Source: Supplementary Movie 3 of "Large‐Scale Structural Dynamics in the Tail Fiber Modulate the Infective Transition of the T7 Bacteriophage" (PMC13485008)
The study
T7 infects E. coli and carries six L-shaped, about 40-nm-long tail fibers, each a trimer of the protein gp17, with two straight sections (proximal and distal to the tail) separated by a kink. The authors study the structure and movements of the fibers with atomic force microscopy (AFM), high-speed AFM (HS-AFM), molecular dynamics simulation and X-ray scattering.

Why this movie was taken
Still images and ensemble averages do not show how one fiber behaves over time, so isolated fibers were followed by HS-AFM. Recombinant His-tagged gp17 fibers, without phage or tail tube, were adsorbed on a coated mica surface and scanned in non-contact mode in diluted PBS, at about 10 frames per second (scan area about 80 × 80 nm). There is no fluorescent label: colour is height, from black (0) to white (5 nm, colour bar). Single panel; the clock is in seconds, 0.0 s in the first frame and 6.8 s in the last usable one. Scale bar 20 nm. The paper does not identify the other material in the field.

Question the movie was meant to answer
Does the shape of a single surface-adsorbed tail fiber change over time, and if so, how and how fast?

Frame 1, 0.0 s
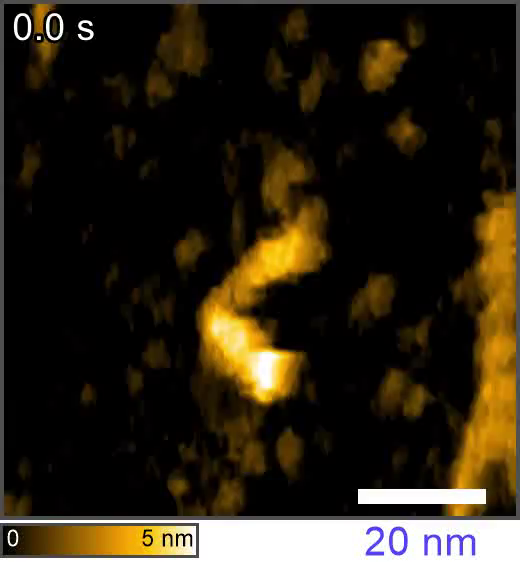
The object here is a single T7 tail fiber, a trimer of gp17 cut off from its virus and lying on coated mica. On the phage, the proximal section anchors to the tail and the distal section ends in tip domains that contact lipopolysaccharide on *E. coli* (PMC8043750); other work suggests that fibers can be held against the capsid or released to bind the cell surface, helping to search for or anchor to the host (PMC9569847). The kink is the obvious candidate for a hinge. No ATP or motor is involved, so any shape change must come from thermal motion, limited by adhesion to the mica and possibly nudged by the scanning tip. The experiment asks whether one fiber holds a fixed angle or flexes.

At the start the fiber is clearly bent: two fairly straight arms, roughly 23 and 16 nm long, meet at close to a right angle, consistent with the known 40-nm L. The short arm is thick and stands about 4.5 nm high, while the long arm is slim beside the kink and broader at its free end. In the study's model of gp17 the proximal section is a slim coiled coil carrying loosely packed anchor domains, and the distal section is shorter and thicker, ending in the tip domains. The short arm is therefore probably the distal section and the long arm the proximal one. The low patches nearby are unidentified but can serve as references for drift. One frame cannot yet show flexibility.

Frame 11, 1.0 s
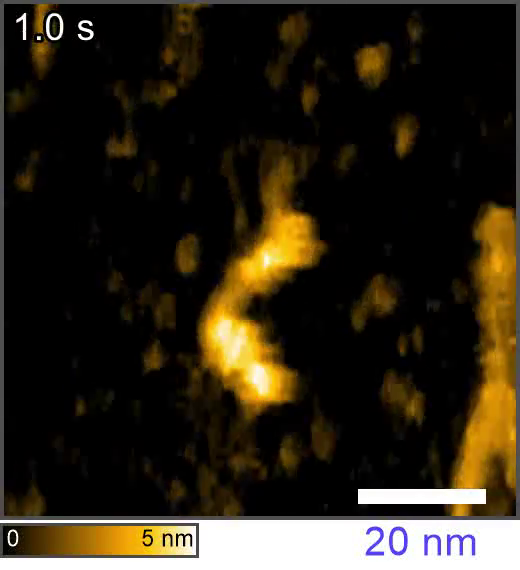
The fiber keeps its bent, roughly right-angled shape through the first second, while its arms jitter around that shape. The kink and most of the short arm stay in register with the surrounding patches, so the molecule is probably held there by the mica. The free end of the long arm is more mobile: around 0.1 s it stretched outward as a low tail a few nanometres long without changing the angle, which stayed near 90 degrees, and by 0.3 s the tail had gone and the bend had opened to about 100 degrees. Afterward the angle wandered between about 92 and 101 degrees. So brief an excursion, with no lasting change, fits thermal fluctuation of a partly adsorbed fiber, though a push from the tip could look the same. It does not yet show hinging between distinct states.

The short arm's free end has dropped from its near-5-nm peak, and tall spots come and go on the long arm too, so single tall spots are poor markers; parts of the fiber probably lift and resettle. The short arm as a whole nevertheless stays taller and thicker than the slim inner part of the long arm in every scan, which supports reading it as the distal section.

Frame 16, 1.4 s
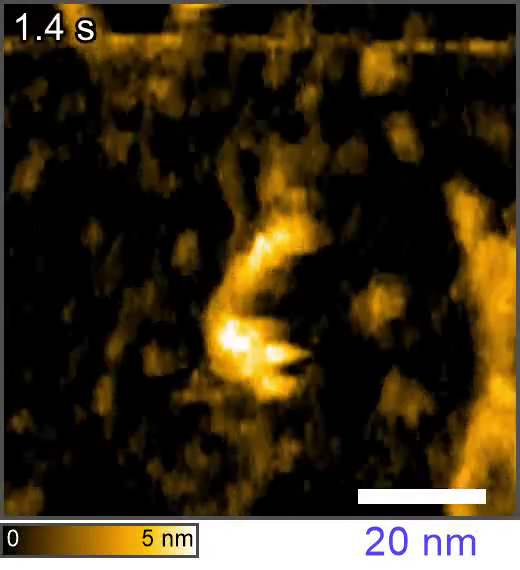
The fiber stays bent and in place through 1.4 s, but the free end of its short arm now looks restless. That end is notched at 1.2 s, and by 1.4 s it shows two prongs, one in the arm's earlier direction and one swung roughly 20 degrees toward the long arm. The gp17 trimer has probably not frayed, since such phage fibers are generally very stable. More likely the end moved while successive lines were scanned, so one image caught two positions. This last scan is also noisier, with a raised background, so tip disturbance could equally have made the fork or displaced the end.

The long arm changes in apparent width and height and turns slowly, by about 5 to 10 degrees over these scans, away from the short arm, so the bend opens slightly. Mobility is therefore not confined to one arm. The neighbouring ridge's upper end changed shape by 1.2 s and leans toward the fiber, so the isolated patches are the safer drift references. No lasting new angle has appeared.

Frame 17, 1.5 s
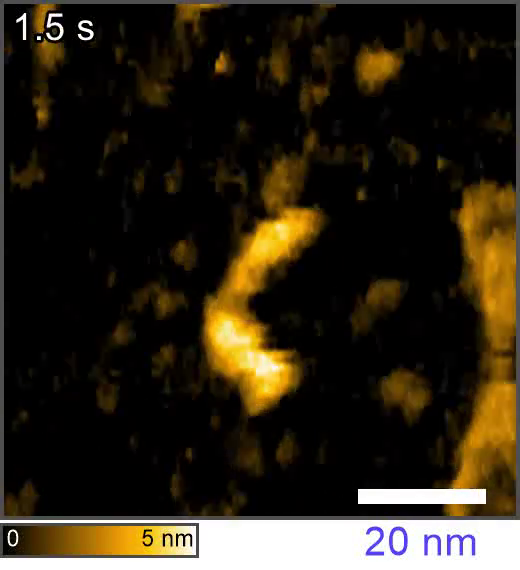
The fiber returns to a single, compact bent shape within one scan, so the fork at 1.4 s did not mark lasting damage to the gp17 trimer. The short arm now ends in one broad, tall, blunt tip with a corner pointing away from the long arm, opposite to the inward prong it showed before. This fits an end that is loosely held by the mica and still shifting by a few nanometres, faster than one scan can follow. The raised background noise cleared at the same moment, however, so a brief tip disturbance remains just as good an explanation.

The long arm has a smoother outline and keeps the slightly steeper direction it reached by 1.4 s, and the kink stays in place beside the fixed patches. The arms meet at roughly 100 to 105 degrees, as in the previous scan, so this is the end resettling rather than hinging at the kink. The neighbouring ridge still leans toward the fiber, so its change of shape has lasted several scans and is not just part of the passing noise.

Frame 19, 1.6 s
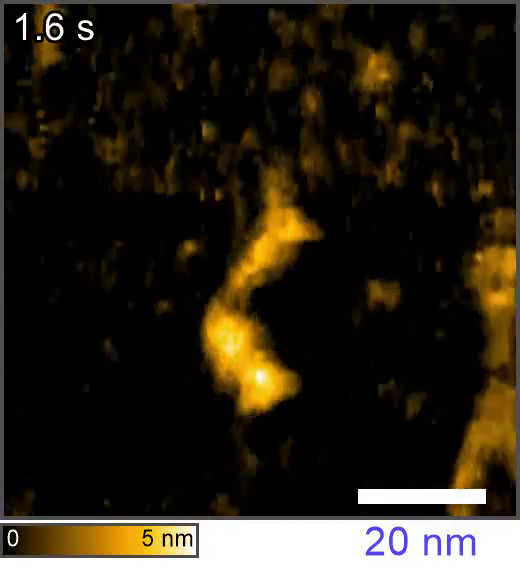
The free end of the long arm is now the restless part. At 1.5 s the arm ended in one smooth tip. Now a point remains near its old position, while a second bulge runs toward the low patch just beyond it, which was already there at 1.5 s. If both belong to the fiber, only its end moved, by a few nanometres during the scan, because the arm as a whole turned by less than about 3 degrees. Alternatively, material in that patch may simply have merged with the tip. The noisy background stops abruptly just above this end, and the ridge's upper end also looks eroded, so a tip or baseline disturbance could explain part of the change.

The arm also looks thinner and lower beside the kink. This is where a slim coiled-coil shaft would be expected if the long arm is the proximal section, but much of the field reads lower in this scan, which exaggerates the thinning. The kink itself stays put, and the short arm keeps its direction and blunt end, having lost only its sharp corner. Loose ends around a held bend still fit better than a switch to a new angle.

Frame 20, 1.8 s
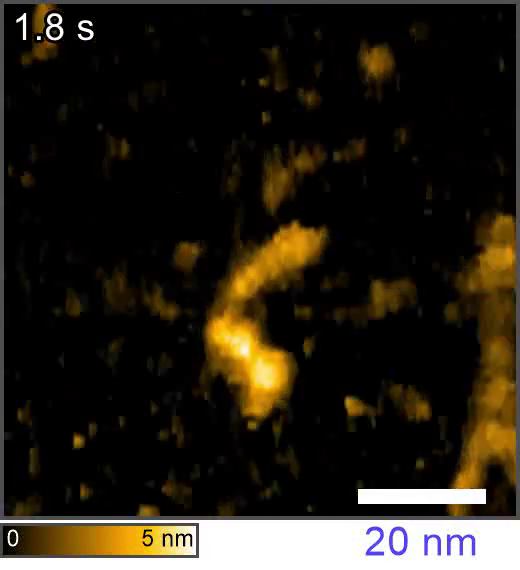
The long arm has settled back into one continuous strand with a single blunt end, so its split tip at 1.6 s was transient. The low patch beyond it remains but is now separated from the fiber by a dark gap. That favours the patch having merged with the tip in the earlier scan, although an end that swung out and returned within 0.2 s would leave the same picture. The noise above has also largely cleared.

The arm now curves gently inward along its outer half, closing the bend by perhaps 5 to 10 degrees, no more than its usual jitter. The stretch beside the kink is low and thin for a second scan, which slightly strengthens the case for a real structural feature there, perhaps a slimmer or more compliant segment. The short arm keeps its direction but resolves into two tall lobes, and its end has narrowed. These could be gp17 domains or parts lifted off the mica. The kink remains in place, with no new lasting angle.

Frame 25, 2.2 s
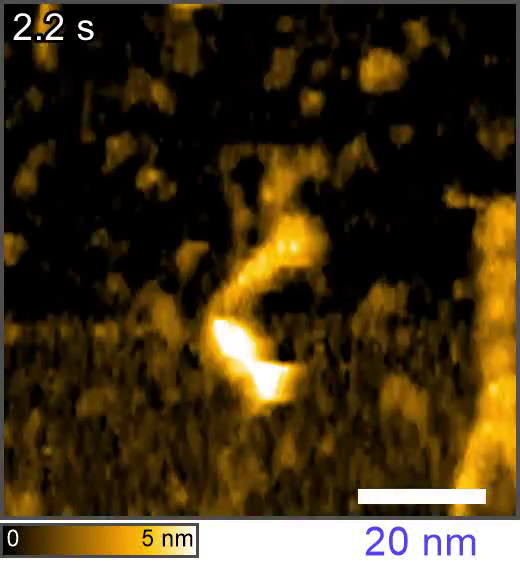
The fiber keeps its bend while the outer part of its short arm shifts by a few nanometres and returns. At 1.9 s that end sits offset toward the long arm's side, joined to the kink by only a narrow neck. By 2.1 s the arm is one straight piece again, and at 2.2 s the end again shows an inward corner. Its abrupt, flat edge suggests movement between scan lines, whether thermal or tip-driven.

The two-lobed short arm recurs, so the waist may be a real boundary between gp17 domains and perhaps a second compliant point. The long arm also stays slimmer beside the kink, though its height contrast is exaggerated now: the background rises from about the kink downward, so the short arm's near-saturated height does not show that it lifted.

The long arm's tip turns pointed, then blunt. The patch beyond it touches the tip again with no clear swing, supporting simple merging at 1.6 s. The arms remain near a right angle, with no lasting hinge motion.

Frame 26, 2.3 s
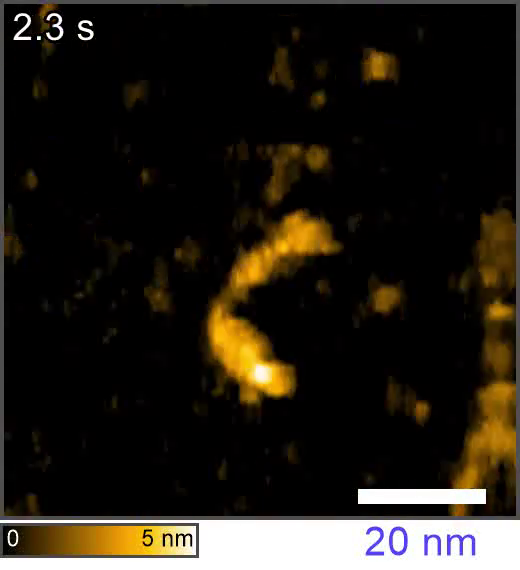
The fiber keeps its near-right-angle bend while the loose end of its long arm shifts again. That end was blunt at 2.2 s and now carries a small point, about 3 to 4 nm long, on the side facing the inside of the bend. Its flat lower edge runs along a scan line, so the end probably moved partway through the image, by thermal motion or a tip push.

The short arm keeps its direction and ends in a rounded tip with one tall spot, close to where the waist was. The proposed domain boundary there is therefore weaker. The narrow, low stretch of the long arm beside the kink persists even with a clean background, making a slimmer or more flexible segment more plausible, though not proven.

The fiber has probably not flattened: the ridge and patches also look lower, in bands, so the height baseline shifted. This supports the earlier doubt about lifting at 2.2 s.

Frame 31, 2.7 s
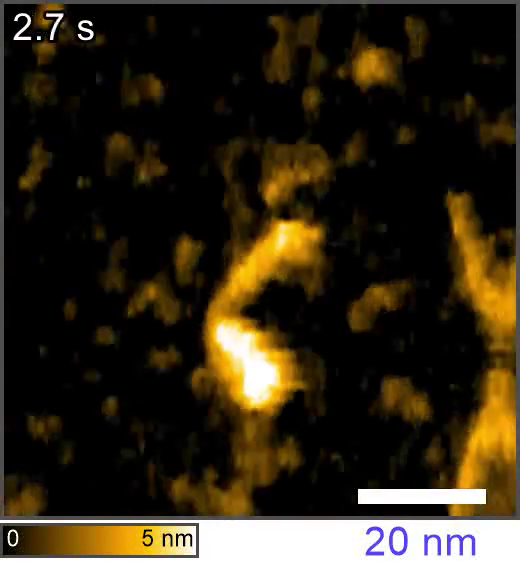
The fiber stays bent near a right angle, while its short arm flexes briefly partway along its length. At 2.5 s that arm's outer third sits offset, joined to the rest by a narrow neck, and by 2.6 s the arm is straight again. The neck has now appeared near the same place several times, which partly restores the idea of a compliant boundary between gp17 domains, although movement between scan lines could also produce it. The long arm's end changes outline but the arm keeps its direction. Its shaft beside the kink stays the slimmest part of the fiber in all these scans; it only looks broader at 2.7 s because everything reads higher then.

The short arm's saturated height is not good evidence of lifting for the same reason, since the patches and background rise too.

The neighbouring ridge changes more. Its upper part is missing at 2.5 and 2.6 s, then returns as a slanted strand about 20 nm long, leaning toward the fiber. Its lean therefore recurs, so the ridge probably contains a loosely held strand, perhaps another fiber, and is a poor drift reference.

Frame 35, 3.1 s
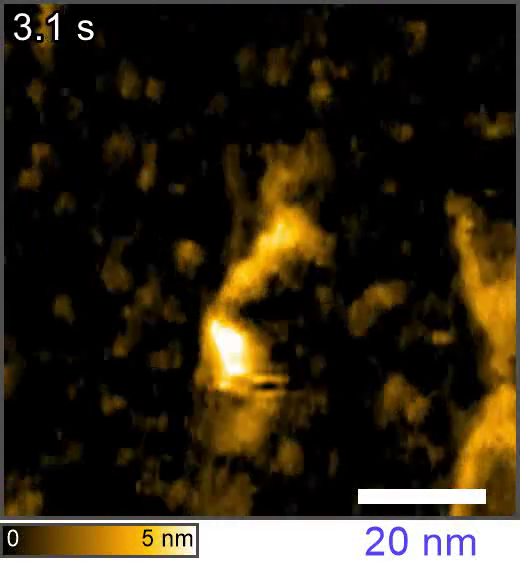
The outer part of the fiber's short arm becomes much more mobile, while the kink and long arm keep their places. At 2.9 s the arm is broken into offset pieces: a tall block at the kink, a small bump on the outer side, and a tip displaced a few nanometres toward the inside of the bend. It is one piece again at 3.0 s, so the gp17 trimer had not come apart. By 3.1 s only about 10 nm of tall arm remains, cut off flat along a scan line with streaks pointing inward, and a low, broad smear lies where the end should be.

The end probably moved during the scan, perhaps too fast to trace, but tip dragging is equally plausible. The smear could be a blurred or flattened end, or the low material already present there enlarged. This repeated break partway along again suggests a compliant point, without proving one.

The long arm's end now merges with the patch beyond it, while its slim shaft beside the kink is unchanged, as expected of a constant feature such as a coiled coil.

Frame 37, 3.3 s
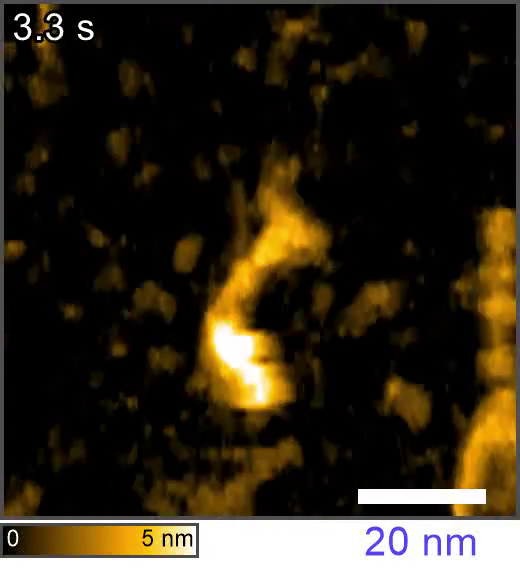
The fiber's short arm is traceable again almost to its usual length, so the cut-off at 3.1 s was a passing loss of contact or tracking rather than loss of part of the gp17 trimer. The arm now runs about 14 nm from the kink and ends in a broad tip. The smear where its end should have been has gone, which favors a blurred or dragged end over enlarged background material. The tall crest of the arm still steps sideways partway along, with a lower shoulder inside the bend. This recurs near the earlier neck and fits a compliant point, though movement between scan lines would look similar.

The long arm keeps its direction and its slim shaft curves smoothly into the kink. Its end forms a Y, probably the tip plus the adjoining patch. The bend stands slightly open, at about 110 degrees, as it did at 3.1 s.

The neighbouring strand has swung upright, away from the fiber, and appears in offset bands, as expected if it shifts between scan lines. Its base stays put, supporting a loosely held strand.

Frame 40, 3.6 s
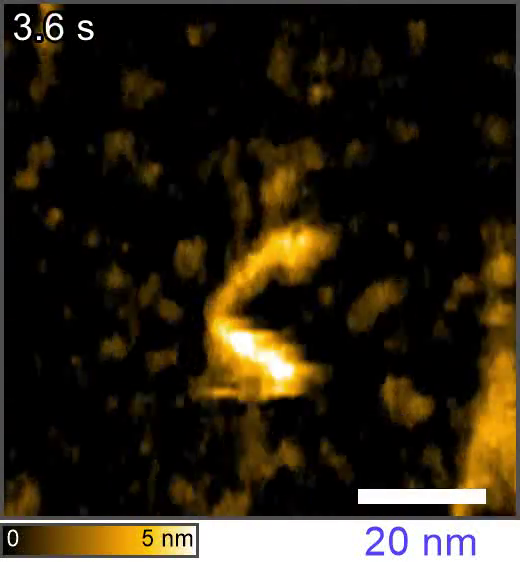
The fiber now folds at its kink, the clearest hinge-like movement so far. At 3.4 s the short arm is straight and in one piece, at roughly 95 to 100 degrees to the long arm. By 3.6 s its tall crest has swung about 20 degrees inward, and the long arm's outer part also lies about 5 degrees lower, so the bend has closed to about 75 degrees. The kink and nearby patches stay in place, ruling out simple drift.

Because the short arm's crest turns almost as a unit, compliance at the kink explains this better than the proposed weak point partway along it, and "loose ends around a held bend" is now too restrictive. The slim shaft beside the kink keeps its direction, so the turn is at the junction between the slim and thick sections. Thermal motion could drive the swing if the short arm's grip on the mica loosens. However, a flat-edged, low smear remains near its former position, so the arm may have moved during scanning or been pushed by the tip. Later frames must show whether the angle persists.

The long arm's end has separated from the patch beyond it, supporting the reading of the Y as two objects.

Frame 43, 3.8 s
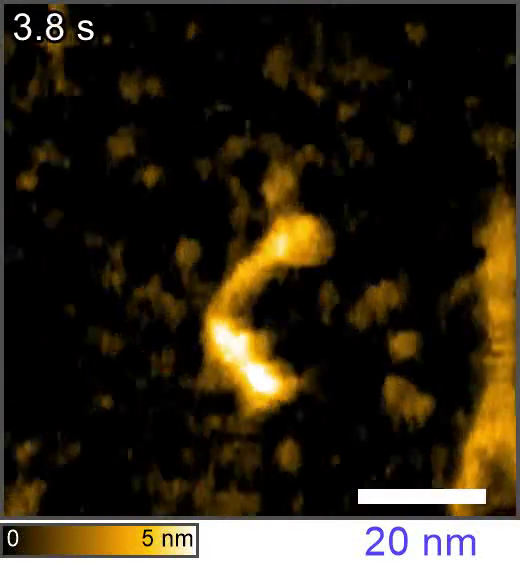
The fiber's fold at 3.6 s was brief: by 3.7 s the short arm's tall crest has swung back outward by about 10 to 15 degrees and the long arm's outer part has lifted away from it, so the bend reopens to roughly 95 degrees and stays there at 3.8 s. With the kink in place and no lasting new angle, this fits a compliant hinge fluctuating thermally around a preferred bend. Recoil after a tip push remains possible, because the flat smear beside the short arm persists at 3.7 s and disappears only at 3.8 s.

The long arm's end broadens at 3.7 s, touching the patch beyond it, then becomes a rounded knob about 9 nm wide on a slimmer shaft. A slim shaft with a broad end matches the model of the proximal section, so the knob is probably the cluster of gp17 anchor domains that would normally sit on the tail. The arm's earlier blunt and pointed ends would then be the same domains rearranging or imaged while moving. The short arm again shows two tall lobes, supporting a real boundary there.

The neighbouring strand, faint and banded at 3.7 s, is upright and continuous again.

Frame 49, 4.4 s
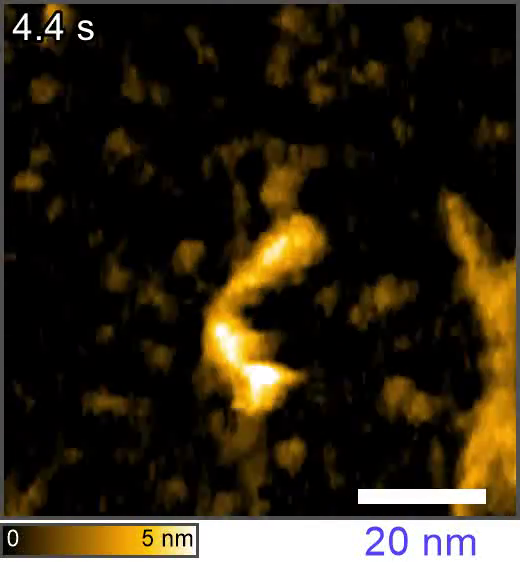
The fiber keeps its kink and a bend near 95 degrees from 3.8 to 4.4 s, so the fold at 3.6 s does not recur, and the preferred-bend picture holds. Motion is again concentrated in the outer short arm: it is straight at 4.0 s, steps sideways at 4.1 s, straightens with its end cut off flat at 4.2 s, and by 4.4 s ends in a wedge pointing inside the bend. The repeated step between two tall segments supports a compliant boundary within gp17, but the flat edges still allow movement between scan lines or tip dragging.

The long arm's knob becomes pointed at 4.0 s and blunt again afterward, so it is not one rigid globule. Anchor domains with no tail to dock on could shift in this way, though the outline also depends on how the end moves during the scan.

The neighbouring strand stays upright through 4.2 s, then its upper part leans about 30 degrees toward the fiber by 4.4 s, while its base stays put. This is the same lean seen at 2.7 s, so it probably pivots about an anchored point; whether it is another fiber remains unknown.

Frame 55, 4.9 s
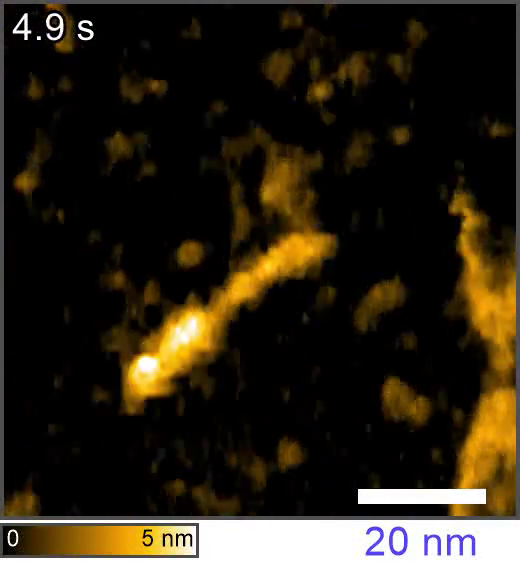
The fiber straightens at its kink between 4.8 and 4.9 s, the largest shape change so far. Until then its arms met near 90 to 95 degrees, and the short arm's inward wedge had resolved into a straight rod. From one scan to the next that arm swung outward by roughly 80 degrees, leaving its old site empty. The bend is now about 175 degrees and the end-to-end length about 41 nm, close to the known contour length, so gp17 has opened rather than broken.

The junction between the slim and thick sections stays within a few nanometres of the old kink, and the long arm keeps roughly its direction, so the kink acts as a hinge. With the fiber straight, a low, narrow waist marks that junction, about 22 nm from the long arm's end, as expected of a thin flexible link between shaft and distal section. The short arm's two tall lobes survive the swing, strengthening their reading as real structure. A single, fixed right-angle bend is now too narrow a picture. Either adhesion to the mica or gp17's own preference may have held that angle; in the study's simulation the same junction takes both straight and bent forms without a surface or tip. Thermal motion could therefore suffice, but a tip push remains possible, and the path, across or off the mica, was not captured.

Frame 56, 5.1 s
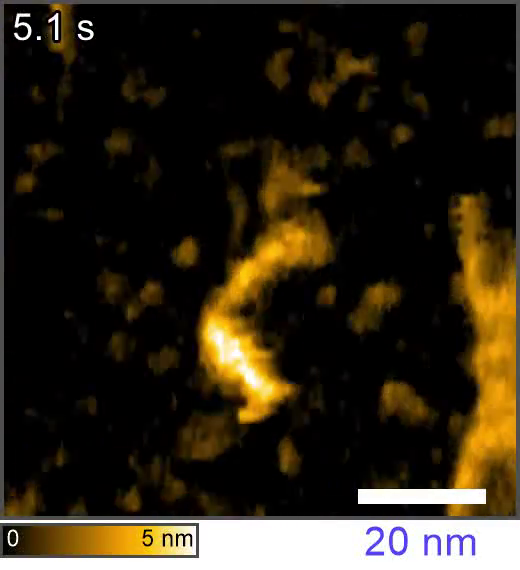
The fiber refolds at its kink, so the straight form was a short-lived, reversible state, caught in just one scan. By the next scan, about 0.14 s later, the short arm has swung back by roughly 80 degrees to the side it occupied before, and the arms again meet near 95 degrees. The kink and the patch beside it have hardly moved, and the long arm lies within about 10 degrees of its course in the previous scan, making a compliant hinge in gp17 more convincing.

Returning to nearly the same angle again favours a preferred bend, though no longer a fixed one. The bent shape may be intrinsically favoured, or the arm may simply have found its old mica site again; one return cannot separate these. Thermal motion could drive it, though tip pushing remains possible.

The short arm's end forks with a flat lower edge, probably because it is still moving between scan lines. Its two lobes now merge into one crest, so they are not consistently resolved. The long arm's end has broadened again.

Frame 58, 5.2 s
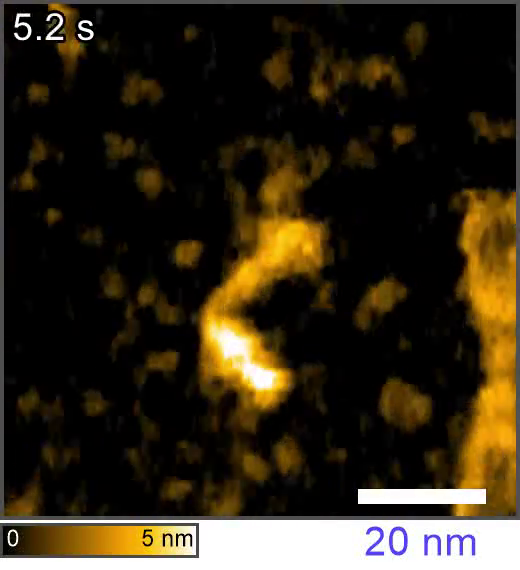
The fiber holds its regained bend for another scan, at roughly 90 to 95 degrees, so the refolding at 5.1 s was not just a pass through this angle. Two successive scans favour a bent resting position, but cannot separate gp17's own preference from adhesion at the same mica site.

The short arm's fork has closed into one rounded end about 14 nm from the kink, and the broad, low patch beyond it has largely gone. Both changes fit an end that was still shifting in the previous scan and has now settled, though the patch may have been unrelated material. The two tall lobes reappear along this arm, which again suggests a real subdivision of gp17 that is resolved only when the arm lies still.

The long arm again carries a broad knob on a slimmer shaft, as at 3.8 s. This recurrence supports reading it as the proximal end, with its anchor domains bunched beyond the coiled-coil shaft.

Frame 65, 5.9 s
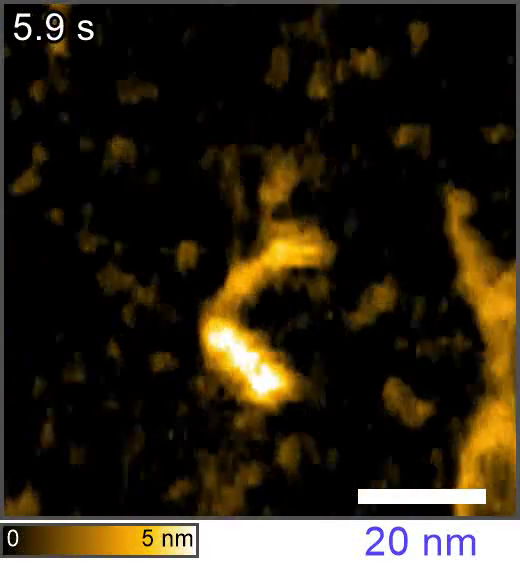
The fiber stays bent through this interval, so the refolding after 4.9 s has now held for about 0.8 s, much longer than the straight state was seen. This strengthens the case for a bent resting position, though adhesion to the mica could still be what holds it.

Within that bend, the short arm's outer part becomes unsettled again. At 5.6 s a lower tip is offset from the tall block at the kink, at 5.8 s the tip steps inward with flat fragments below it, and by 5.9 s the arm is one straight rod. Its crest is now nearly continuous, so my suggestion that two lobes appear whenever the arm lies still looks wrong.

The long arm's knob tapers at its tip by 5.3 s, but its outer third stays broader than the shaft, which fits anchor domains that rearrange rather than a rigid globule. By 5.9 s this outer third curves inward, perhaps flexing, but its streaked, flat edges suggest movement between scan lines.

The neighbouring ridge, still leaning toward the fiber, opens into a fork with one slim strand, suggesting it contains more than one strand.

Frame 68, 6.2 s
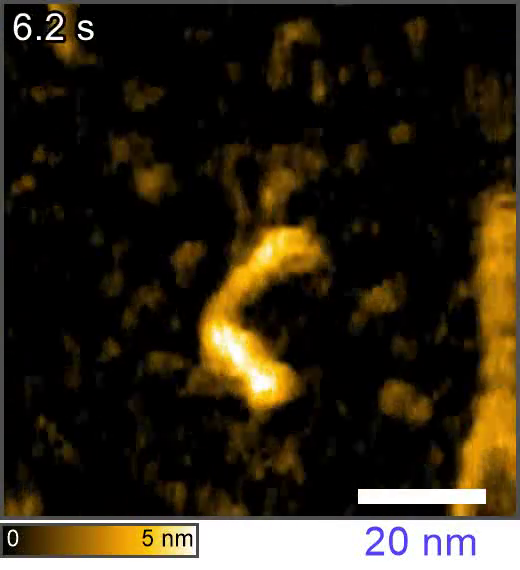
The fiber stays in its bent resting state, which has now lasted about 1.1 s since the refolding at 5.1 s. Its arms meet at roughly 90 to 100 degrees, a little more open at 6.0 s than at 6.2 s, which is within its usual jitter. The kink stays put, but whether gp17 itself or the mica holds the angle remains open.

The long arm's inward curve relaxes into a nearly straight, blunt-ended rod by 6.0 s, then the end hooks slightly inward again by 6.2 s. This fits a loosely held end bending by a few nanometres, though movement during scanning would look similar. The shaft beside the kink keeps its slim width, about 5 nm including the broadening by the tip, in both scans, so it is a constant feature and fits a coiled coil. The short arm's crest goes from three tall spots to nearly continuous, again arguing against reading the spots as fixed domains.

The neighbouring strand swings upright by 6.0 s and the fork closes. My suggestion of several strands is therefore weaker, since one strand caught in two positions could also have made the fork.

